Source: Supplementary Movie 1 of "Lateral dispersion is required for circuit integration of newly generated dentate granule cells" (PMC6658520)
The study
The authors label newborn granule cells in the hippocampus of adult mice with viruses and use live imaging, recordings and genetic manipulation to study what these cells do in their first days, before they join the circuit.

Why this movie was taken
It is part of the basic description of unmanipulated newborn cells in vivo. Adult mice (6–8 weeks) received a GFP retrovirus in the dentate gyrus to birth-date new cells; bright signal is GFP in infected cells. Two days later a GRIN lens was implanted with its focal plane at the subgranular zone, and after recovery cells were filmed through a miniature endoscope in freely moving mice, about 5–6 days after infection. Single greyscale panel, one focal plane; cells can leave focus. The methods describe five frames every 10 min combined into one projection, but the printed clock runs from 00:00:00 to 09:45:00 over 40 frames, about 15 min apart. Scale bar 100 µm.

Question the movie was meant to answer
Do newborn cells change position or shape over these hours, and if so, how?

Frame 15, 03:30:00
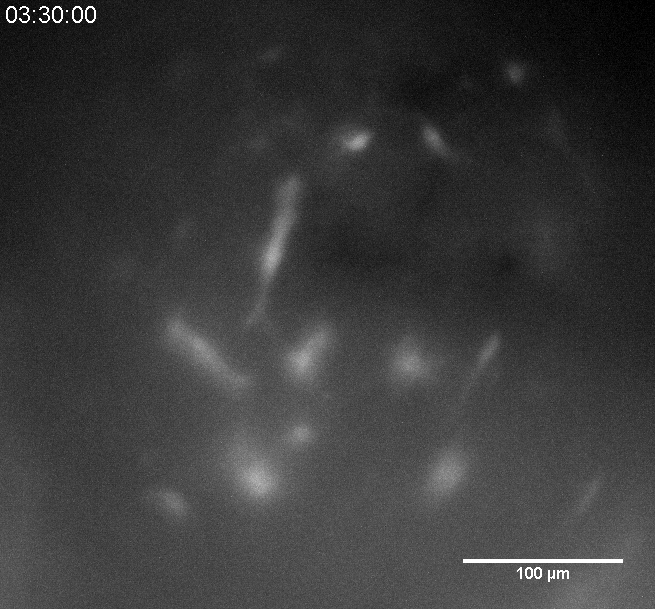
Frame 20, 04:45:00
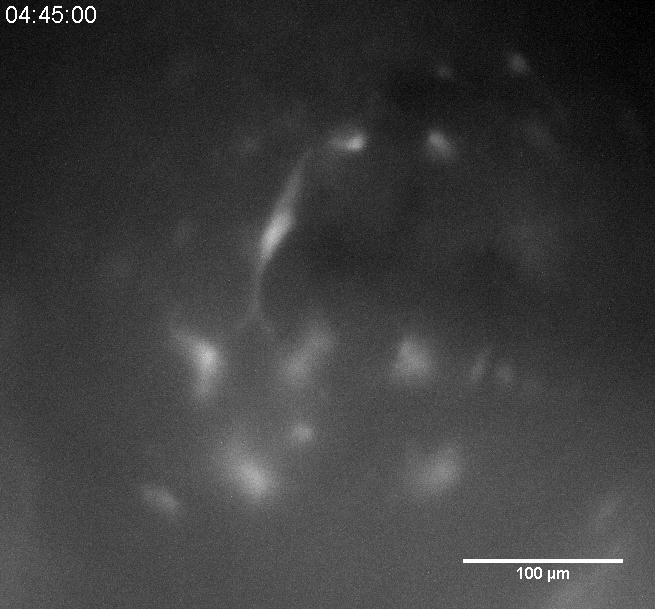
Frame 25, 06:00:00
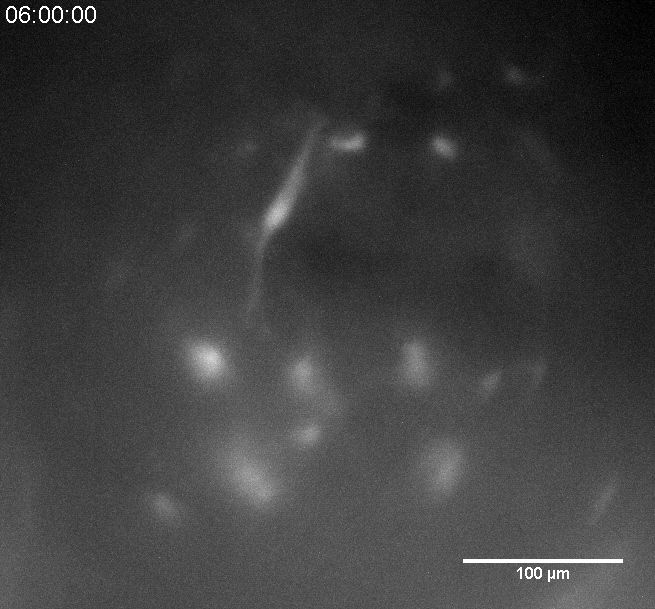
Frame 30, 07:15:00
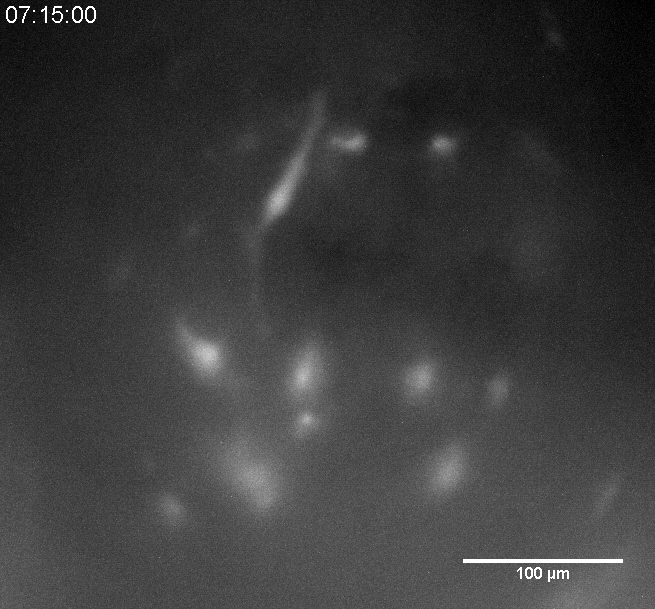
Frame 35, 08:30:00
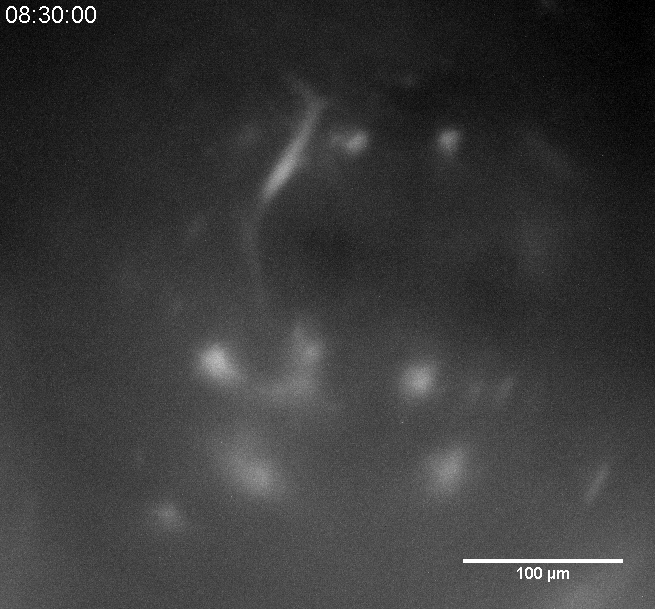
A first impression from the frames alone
The rear process is paid out behind the soma while its end stays anchored, as if a neurite were laid down by somal translocation. Seen: the soma moves steadily away while the tail's far end shifts little, and the tail becomes long, thin and faint without a sustained rear withdrawal. Established: migrating neurons are usually pictured with a short rear that retracts, but in some neurons, such as cerebellar granule cells, the soma moves away and leaves an axon behind. Inference: this newborn dentate cell may be generating its axon, or a tether, by moving its soma rather than by growth cone advance. That would make migration and neurite formation one process.

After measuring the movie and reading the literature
Newborn neuron's rear fibre lengthens as it moves
In the one cell measured, a newborn hippocampal neuron moved about 76 µm in six hours while a faint rear fibre stretched out behind it, but the fibre's true end was never seen and one of its branches disappeared, so whether it was an axon being laid down was not tested.

First, what could not be tested: these files have no axon marker, depth or later time points, so axon formation and physical tethering are untested. The observation rests on one cell.

That cell is a spindle-shaped newborn granule neuron with a process in front and one behind. The first reader proposed that the rear process is paid out from an anchored end as the soma moves, like an axon being laid down.

The basic geometry is there. In frames 15-40 the soma moves 76 µm while one nearby cell stays put. At the lowest fixed threshold the visible rear grows from 48 µm (frame 16) to 106 µm (frame 40), and its last visible point shifts 13-19 µm lengthwise.

'Anchored' is weaker. At a stricter threshold the end recedes about 25 µm by frame 34, and late in the movie the trace breaks at a gap behind the soma. The end is a fork: its left arm is clear in frames 15-24 and gone by frame 28, after which the traced end moves to the other arm. A thin line already lies on that arm's course in frames 1-11. It is never seen joined to the soma, so a pre-existing long process is inferred. The fibre fades about 2.3-fold at fixed rows from frame 22 to 40, with the stationary cell nearly unchanged at the end but dimmer in between.

Some measurements go the other way. A swelling near the soma end hardly moves in frames 28-37, and its later jump may be a change of peak. Summed tail signal rises overall, unsteadily, and signal beyond the visible end rises late, though a neighbour's glare may cause that. These leave paying-out open.

No other movie clearly repeats it (0 of 4). In Movie 4 one cell has a thin rear process but barely moves. In Movie 3 the tracked cell reverses and keeps no visible tail, in a heavily filtered file. Movies 2 and 5 cannot test it.

I favour ordinary bipolar migration with a long, partly pre-existing, remodelling trailing process (60%), over a nascent axon or tether (22%), another cell's process (10%) or focus alone (8%).

The paper reports displacement, speed and leading processes in passages read; Fig. 1d shows processes on both sides of a cell without comment. The nearest paper opened, PMC6491837, states that migrating cortical neurons leave a trailing process that becomes the axon. What remains new is one adult-born granule cell with a lengthening rear fibre of unknown identity.

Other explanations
1. Nascent axon or tether laid down by somal translocation (first reader): about 22%, axon and tether together. FOR: visible tail 48 -> 106 µm with a 13-19 µm lengthwise shift of its end; near-still swelling in frames 28-37; overall rise in tail signal. The mode exists in embryonic cortex (PMC6491837). AGAINST: fork and not a terminus, one arm lost, end recedes 25 µm at a stricter threshold, no axon marker, no later follow-up, Movie 3's cell keeps no visible tail.
2. Part of the tail belongs to another, dimmer cell: about 10%. FOR: gap and sideways offset between soma and tail near frames 31-37, trace broken there at stricter thresholds. AGAINST: continuous with the soma in frames 15-27 and apparently joined again in 38-40.
3. Focal-plane effect accounts for the apparent anchoring or fading: about 8% alone, likely a contributor. FOR: combined single-plane image, early brightness fall, threshold-dependent end. AGAINST: soma displacement relative to a stationary cell is real.

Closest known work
NEAREST OPENED: PMC6491837 (review): migrating cortical neurons leave behind a trailing process, which elongates as the axon. Same: soma leaves a lengthening rear process. Differs: embryonic cortex, with axon identity known. Left as new here: only that one adult-born granule cell shows a lengthening rear fibre during lateral movement; not that it is an axon.
PMC5335612 (opened): postnatally born dentate granule cells in slice culture, somal translocation along the primary dendrite at 8-10 dpi, axonal processes toward the hilus. Differs: 24 h steps, radial movement, no link from translocation to axon laying in passages read.
PMC2766073 (opened): zebrafish cerebellar granule cells, nucleokinetic migration with elongating trailing edge. Differs: species and cell type.
PMC5440592 and PMC4844105: search abstracts only; trailing process as future axon in cortex.
Cerebellar granule cells leaving an axon behind: established knowledge, not checked. Sun et al. 2015 (source reference 11) not found in this corpus.

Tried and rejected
Phase-correlation drift failed on an unsupported argument; drift judged from neighbours, of which only 'top' is clearly stationary, while lower cells shift 10-20 px or more, so local drift of about 10 µm at the bottom of the field is not excluded. Per-frame thresholds in a check fell across the movie and inflate late lengths; replaced by fixed thresholds. My earlier reading that the swelling travels forward 24 µm is withdrawn: most of that is a one-frame peak jump. My earlier threefold fading figure is narrowed to 2.3-fold from frame 22, because at frame 16 the rows lie close behind the soma. Early-line contrast after frame 13 is contaminated by a neighbour. Tail signal at frame 39 (1,397) is a trace failure at the gap.

